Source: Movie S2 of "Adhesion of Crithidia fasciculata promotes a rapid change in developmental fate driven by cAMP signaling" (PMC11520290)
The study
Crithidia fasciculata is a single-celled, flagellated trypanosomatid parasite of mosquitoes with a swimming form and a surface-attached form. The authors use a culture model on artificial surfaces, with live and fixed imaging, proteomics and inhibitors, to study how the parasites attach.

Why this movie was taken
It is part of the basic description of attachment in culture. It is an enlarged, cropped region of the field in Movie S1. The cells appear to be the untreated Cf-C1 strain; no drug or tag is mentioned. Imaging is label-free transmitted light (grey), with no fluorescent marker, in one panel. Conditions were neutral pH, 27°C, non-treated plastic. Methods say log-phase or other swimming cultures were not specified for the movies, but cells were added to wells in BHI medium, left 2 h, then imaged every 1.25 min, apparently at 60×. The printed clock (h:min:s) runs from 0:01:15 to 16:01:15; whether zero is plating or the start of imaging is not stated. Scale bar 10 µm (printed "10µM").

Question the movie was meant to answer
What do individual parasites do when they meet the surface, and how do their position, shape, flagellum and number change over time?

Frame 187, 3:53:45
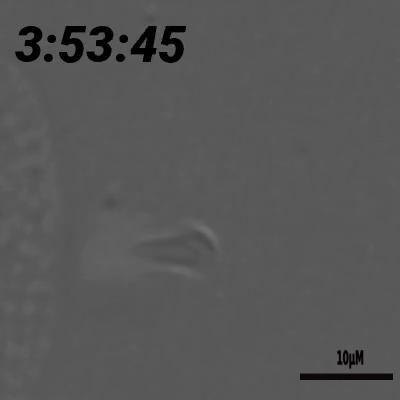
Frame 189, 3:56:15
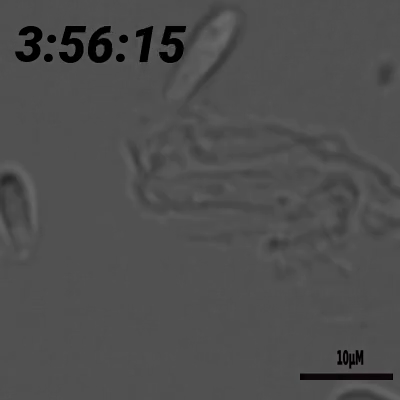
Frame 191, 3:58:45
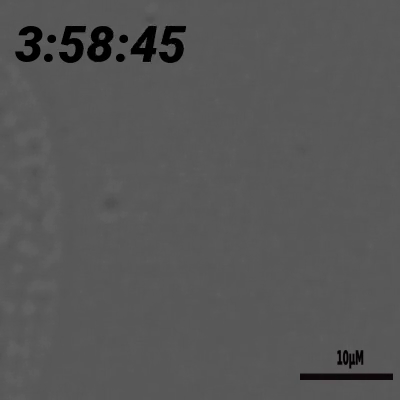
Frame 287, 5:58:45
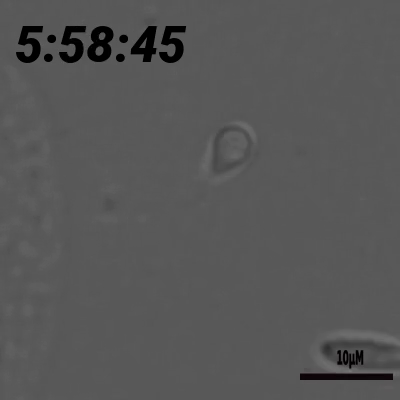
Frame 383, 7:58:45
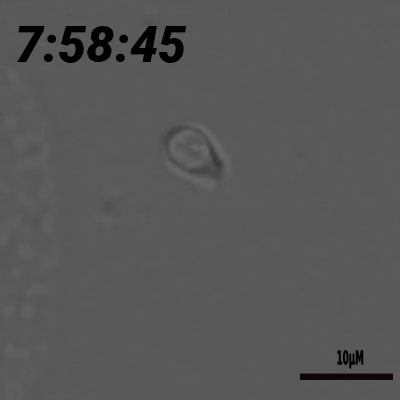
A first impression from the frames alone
The only lasting attachment begins with a joined, probably dividing, pair, and the two partners take opposite fates. Seen: many single swimmers visit for over five hours and none stays. A pair linked by a thin bridge pivots on one spot from 5:43:45. By 5:51:15 one partner, carrying a flagellum about 9 µm long, is gone, and the other stays as a compact teardrop. Inference: cells at or just after cytokinesis may be the most able to attach, or the sister that inherits one flagellum (old or new) may be biased to hold. It is a single case, and two unrelated swimmers stuck together would look similar.

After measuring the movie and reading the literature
Dividing parasites found most colonies in one field
In the one 16-hour field available, six of eight parasites whose lasting attachment could be traced arrived as a pair or while visibly splitting, and in five of those six one partner then swam off; the authors describe one such case but give no counts.

Untested first: attachment per surface contact could not be measured at 2.5 min spacing, scoring was not blind, no second field exists, and nothing marks flagellum age. The cause of what follows is therefore open.

Crithidia swimmers settle near the flagellar base, shorten the flagellum and round up. The first reader saw that the founder of the cluster in Movie S2 arrived as a joined pair and that one partner left. This is correct: frames 273-279 show two linked cells and frame 281 one, with segmented area falling from 5019 to 2466 px. The cell that stays also has a long flagellum, so which daughter stays is unknown.

The event is already described. The text says parasites sometimes attach in pairs and one typically swims away, with an earlier citation, and the video legend calls this a dividing pair.

The reader's inference, that dividing cells are the ones most able to settle, was examined in the parent field, Movie S1. Founders appear as sharp occupancy steps. Six of eight scorable founders arrive paired or furrowed; two are single. In five of six pairs one partner is gone within about 30 min; in the sixth both remain. Four founders or clusters could not be scored. Two snapshot samples put dividing cells at 3-5.5% and 4-8% of in-focus swimmers. At 10%, six of eight has probability 2.3e-5; at 30% it is 0.011. With the clumped founder B counted as single, five of eight has probability 4e-4 at 10% but 0.058 at 30%.

Evidence against a special adhesiveness: some dividing swimmers passed without staying, and two drifted slowly for several samples, as expected if dividing cells simply swim badly and spend longer at the surface. The passing cells were drawn outside founder zones, so that they did not stay is partly built in. The hypothesis-raising event is among the eight. The paper's doublet counts are low just after washing (Fig 2), and its scheme shows single cells settling (Fig 1); early loss of one partner may explain this, but that is inference.

The paper's better attachment at lower, log-phase density (Fig 1) is compatible with a cell-cycle link without showing one. The earlier Crithidia paper mentions single or paired founders without counts; Leishmania work reports reversible adhesion. I did not find the enrichment reported, but the paper cited for pairs could not be opened.

What remains is a count from one field: most founders here were dividing or just divided. A per-contact score in several fields, at higher frame rate and with a flagellum-age marker, would decide it.

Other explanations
1. Longer contact (about 50% as the cause of any enrichment): dividing cells swim badly, sink or drift slowly and get more contact. For: two dividing swimmers lingered 5-10 min while drifting. Against: nothing measured here. Needed test: attachments per minute of contact; cannot be run at 2.5 min spacing.
2. Unrelated swimmers stuck together (about 10% for the original pair; under 5% for C, D, E, F): furrowed symmetric halves argue against; B arrives with extra bright cells and could be a clump.
3. Chance or a wrong base rate (about 10%): would need a dividing fraction near 30% or more among true contacts; snapshots give 3-8%.
4. A single cell attached first, then divided on the surface (about 5%): B-F are already paired or furrowed in the first samples at a previously empty spot.
5. Imaging artefact (under 2%): the step at one spot and the halving of area exclude drift or repeated frames for the main event.
6. Missed transient pairs: occupancy runs of 10 min or more in the interior were debris or passers-by; stays under 10 min are untested.

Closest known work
Nearest: PMC11520290 (source, opened in passages). Same event, described as a dividing pair with one cell leaving, and 'sometimes'. Left as new: the count, 6 of 8 founders against 3-8% of swimmers in its own Movie S1.
PMC6687205 (opened in passages): C. fasciculata rosettes come from 'a single cell or pair of adherent cells'; says 'a small number of single cells' adhere; rosette divisions typically give two stayers or two leavers. No scoring of arrivals; the split fate here concerns newly arrived pairs.
PMC10195081 (opened in passages): Leishmania, 10 adhering cells, 3 of 10 left; most haptomonads non-dividing, and dividing ones can have both flagella attached. The passages read do not say that dividing cells settle preferentially.
PMC5957336 and PMC6771564: abstract openings only; daughter asymmetry in trypanosomes, not settlement.
Ref 28 and other older work on pairs was not reachable and may already hold the point.

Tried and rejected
Old versus new flagellum daughter: the partner leaves between samples and the stayer also has a flagellum, so unreadable. Poles joined by the bridge: ambiguous. First load of Movie S1 ran out of memory, redone. First base-rate sample included blur, debris and a fixed background mark; a stricter second sample gave a somewhat higher dividing fraction and is reported. Following 8 dividing-looking swimmers showed passing cells and two slow drifters. Transient stays of 10 min or more gave no pair that stayed and left. E, G and H have short follow-up.

